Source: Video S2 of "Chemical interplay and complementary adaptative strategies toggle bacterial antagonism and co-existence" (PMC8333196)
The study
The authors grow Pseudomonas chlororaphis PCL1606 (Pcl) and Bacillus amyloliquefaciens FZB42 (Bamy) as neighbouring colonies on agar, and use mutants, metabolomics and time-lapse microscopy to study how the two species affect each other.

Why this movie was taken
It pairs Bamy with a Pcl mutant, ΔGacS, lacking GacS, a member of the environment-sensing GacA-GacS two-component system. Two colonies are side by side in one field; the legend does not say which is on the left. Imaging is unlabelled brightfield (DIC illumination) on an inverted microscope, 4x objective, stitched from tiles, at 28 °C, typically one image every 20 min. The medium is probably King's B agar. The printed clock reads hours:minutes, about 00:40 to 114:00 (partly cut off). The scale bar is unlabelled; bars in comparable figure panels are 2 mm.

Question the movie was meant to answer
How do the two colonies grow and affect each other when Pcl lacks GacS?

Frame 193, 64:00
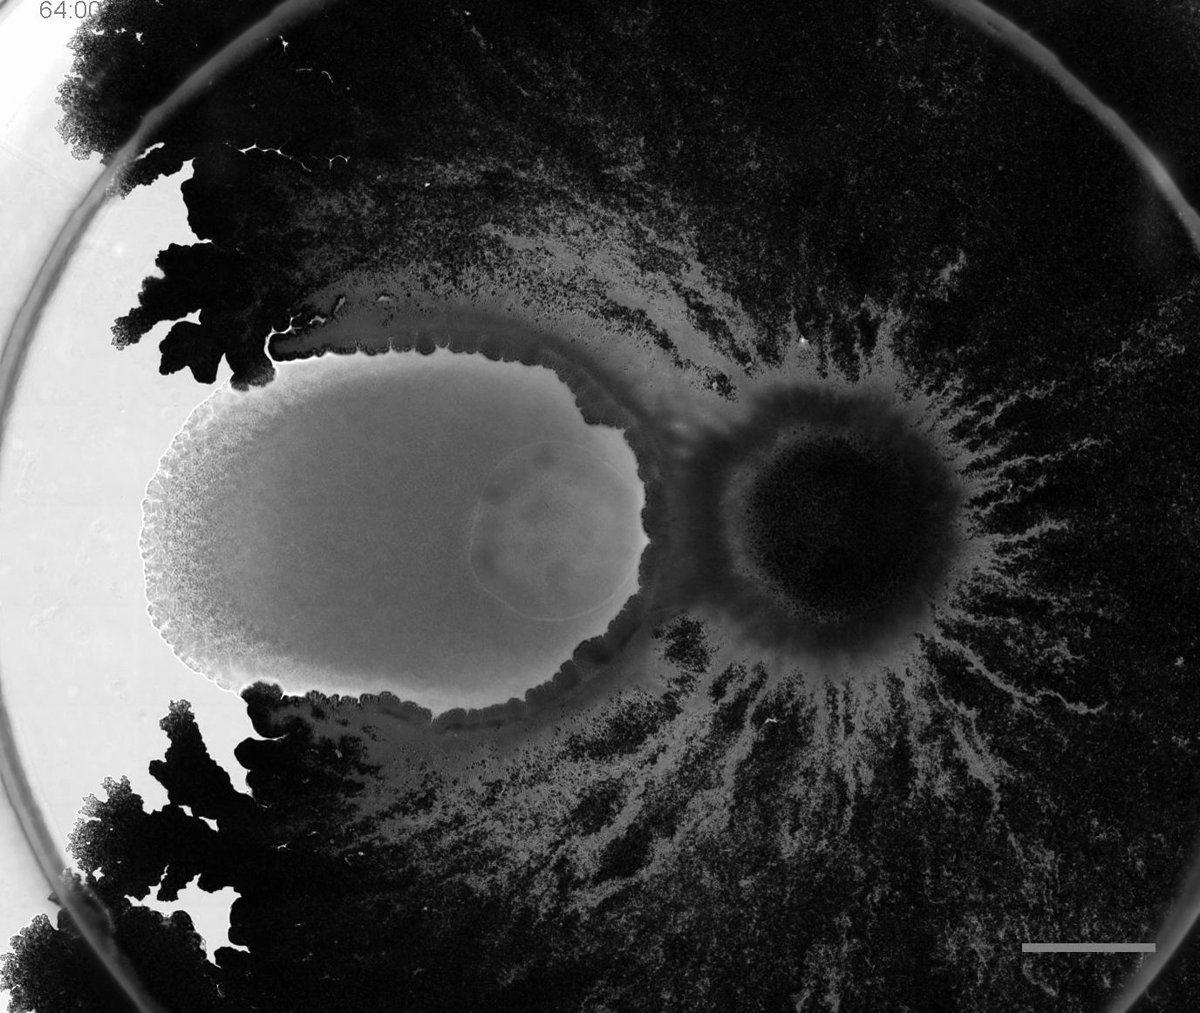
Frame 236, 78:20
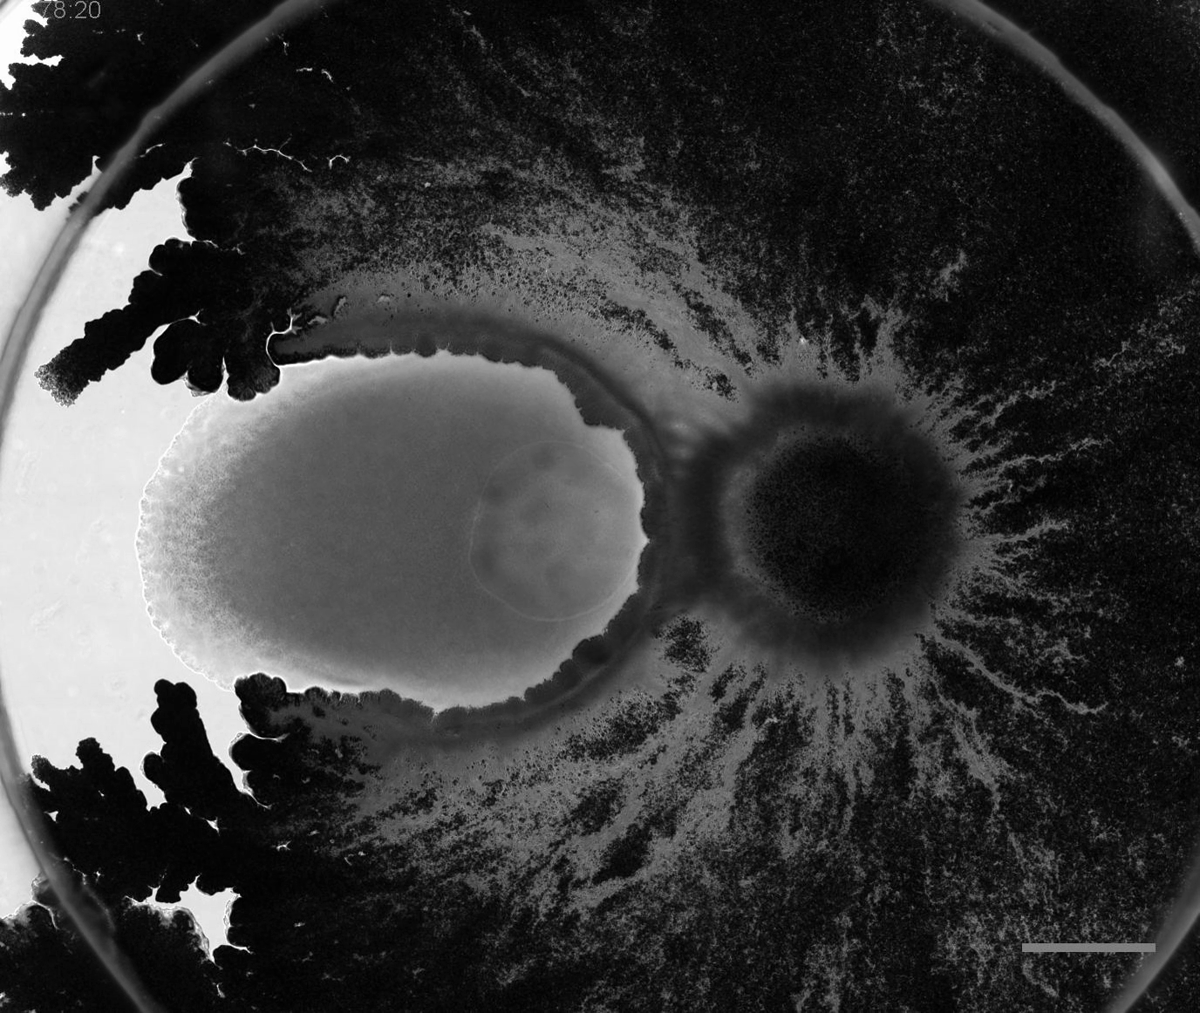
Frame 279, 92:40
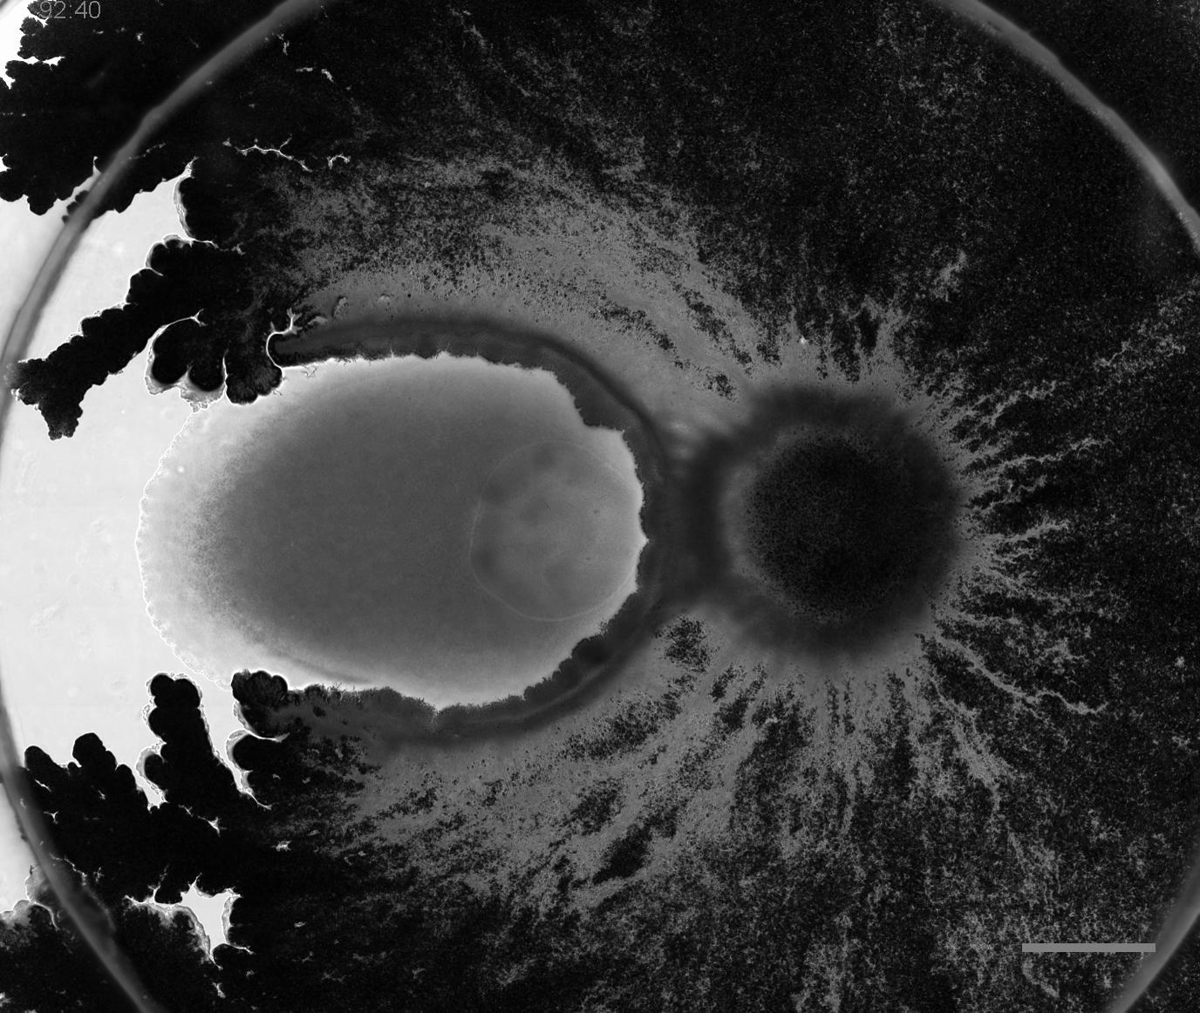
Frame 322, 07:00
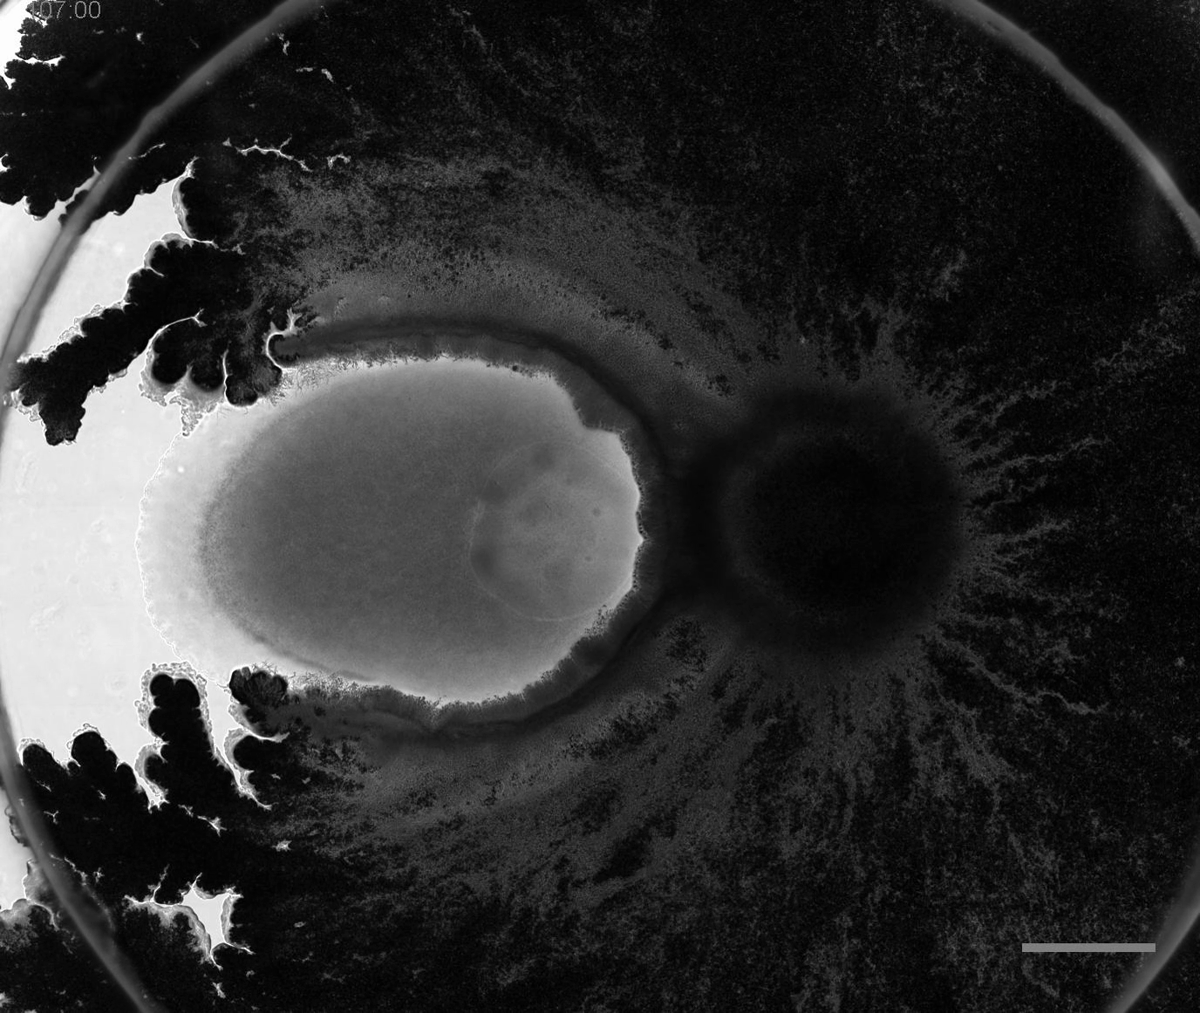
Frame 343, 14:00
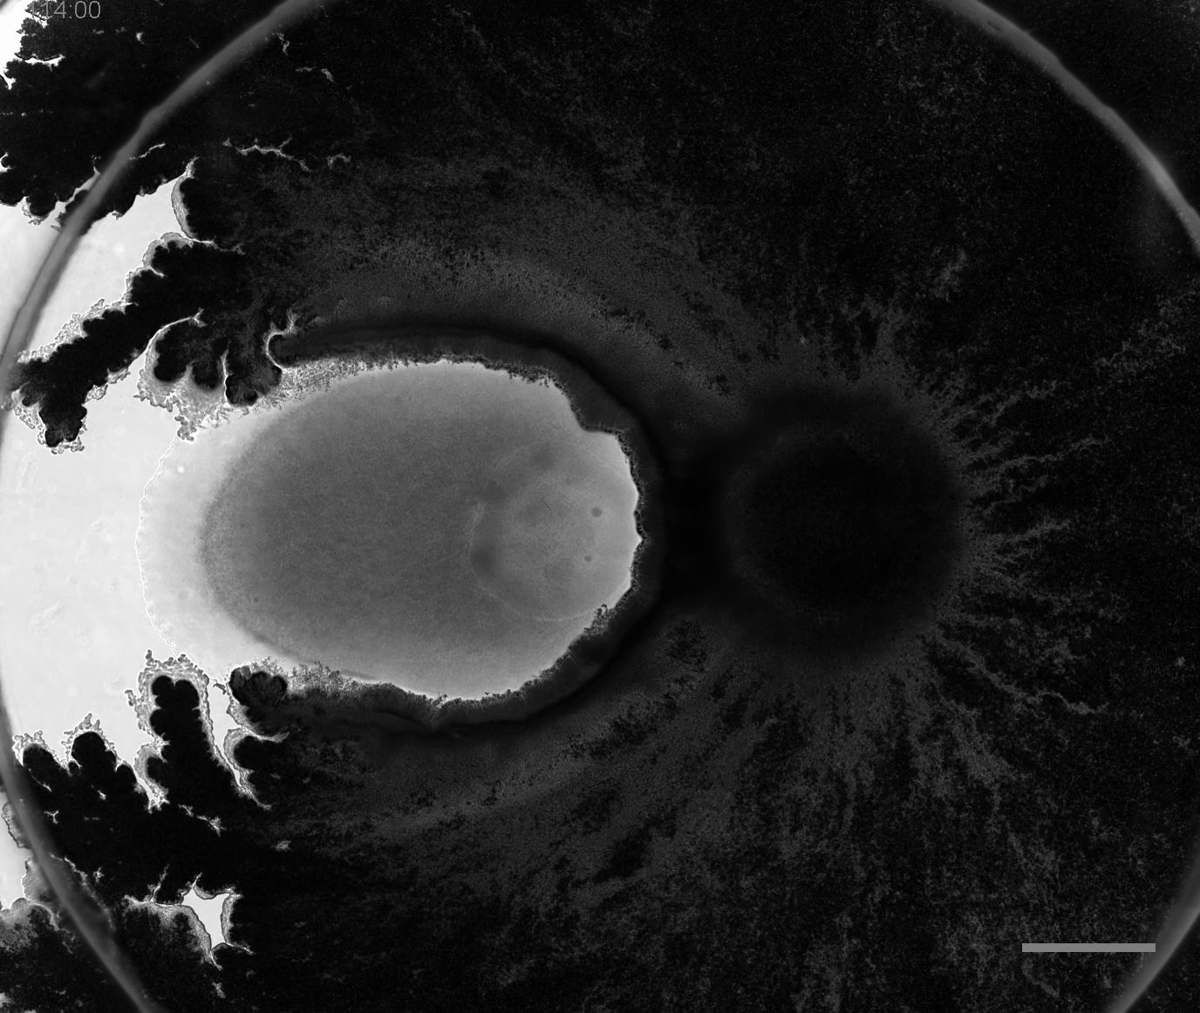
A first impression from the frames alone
Stalled lobes resume spreading as thin granular fringes. Seen: lobes that had become smooth and dense gain a thin pale fringe, first near Pcl's upper corner at about 71 h. Fringes then appear at more lobes, become granular, and reach roughly 0.1-0.3 mm (if the bar is 2 mm) by 114 h. Pcl's own front stays stopped. Inference: a subpopulation may resume growth or motility using nutrients from dying cells, or spreading variants may have emerged. Patchy starts and different onset times fit rare escape better than a uniform medium change, although local moisture could also be patchy.

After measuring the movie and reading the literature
Ageing Bacillus lobes continue outward as thin fringes
Late in this one movie the dense black lobes of the Bacillus colony stop filling in and slow down, but their edges never fully stop on open agar: they creep on as a thin, ropy layer along about half or more of the outline, and several lobe tips speed up again near the end.

What cannot be tested comes first: this is one plate, with no Bamy-alone movie, no replicate, no cells resolved and no humidity record. The cause of what follows is therefore open.

The dark, spreading colony is Bamy; Fig. S5D shows this movie mirrored and labelled. By about 60-80 h its advance into the last bare agar has broken into smooth black lobes. The first reader saw pale fringes form around them and suggested stalled cells waking up, perhaps rare escapees.

The fringes are real. They cover agar that was bare while the dense contours beneath hardly move, and their edges are ropy with lengthening tendrils. Widths reach 0.17-0.42 mm on most profiles. At 60 um outside the lobes, 2% of the Pcl-free outline is covered at 66 h and 77% at 114 h; at 120 um it is 50%, in many separate patches. Pcl's rim is still throughout.

'Stalled' is too strong. In 0 of 12 open-edge profiles did the front stop for 10 h, at four thresholds; in 11 it never fell below 3 um/h, in one it fell to 1.5. Only the walls of the closed pocket nearly stopped (2 of 2). What stops is the filling-in behind the front. 'Resume' is partly right. Two-line fits show a clear speed-up in 4 of 11 profiles, a weak one in 3 and slowing in 4. Six of the seven speed-ups begin at 101-105 h, although those lobes stopped filling in at very different times.

The likeliest single account, about even odds, is an ordinary change in spreading mode in an ageing Bacillus colony. B. subtilis passes through such forms, including looped bundles at the edge, without genetic change (PMC4403855). The clustered late speed-up counts against age alone and suggests a shared cue: moisture, fading inhibition as Pcl thins, or nutrients from dying cells. I cannot separate these. Rare variants fit less well, since the fringe becomes widespread and no wedges or microcolonies like those of Fig. 4A are seen, but they are not excluded.

The other movies do not settle it: in most Bamy is under attack, one ends at 74 h. The paper mentions only Bamy overgrowing the mutant's edge, and its figure ends at 85 h. The result is unreported there but modest. Filming Bamy alone to 114 h with humidity logged, and re-spotting fringe cells, would decide.

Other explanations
1) Shared late change (moisture or condensation, fading inhibition by thinning Pcl, nutrients from dying cells): about 32%, alone or on top of the mode change. For: breaks clustered at 101-105 h; Bamy tendrils enter Pcl's flank from about 93 h; dense rims pale slightly. Against: fringes began at 60-80 h in some places; 4 of 11 profiles slow instead; background steady at 230.8-231.8, though that does not measure humidity.
2) Rare regrowth or spreading variants (the reader's reading): about 10%. For: patchy starts (10 patches at 71 h), different onsets, late speed-ups. Against: fringe finally over much of the outline; no wedge or microcolony foci seen, unlike the paper's variants in the wild-type pairing (Fig. 4A); no full stop to escape from. Not excluded without picking cells.
3) Fluid or matrix without cells, focus or display artefact: about 8%. Against: granular branching texture, fixed dense contours, same result at four thresholds. Cells are not resolved.

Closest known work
Nearest, opened in passages: PMC4403855. B. subtilis colonies change from dendrites to petals to rays, with looped 'van Gogh bundles' at the edge, dependent on surfactin and matrix, no genetic change. Same: distinct ropy outgrowths from older branches. Left as new: FZB42 beside a GacS mutant, at 60-114 h, dense edges slowing and continuing as a thin layer, with late speed-up at some tips.
PMC6478825, opened in passages: B. subtilis 3610 with PCL1606 on LB; slow margin change, no late fringe in the passages read.
Abstract only: PMC7023499, more spatial expansion on poorer medium; PMC11120784, ccdC and dispersal of FZB42 biofilms.

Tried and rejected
My first draft said the front kept nearly the same pace. A check speaks against that for 7 of 11 profiles, so the claim is now 'slows without stopping, then often speeds up'. Plain thresholds gave apparent stalls of 10-25 h that were not seen with a contiguous darkest-pixel front. The ratio of slowest to last window exaggerates speed-up (it picks a minimum), so I use the two-line fits; four fits improve little on one line (residual ratio above 0.75 in corner L and pocket). Dense-arrival versus fringe-onset correlation (rho 0.72) is not used, as slow darkening confounds it, and fringe-start frames in a check are tied to my search window. Ring cross-correlation for drift was spoiled by content entering the crop. Corner lobe M's late speed is unusable. Six searches of titles and abstracts are thin evidence of absence.

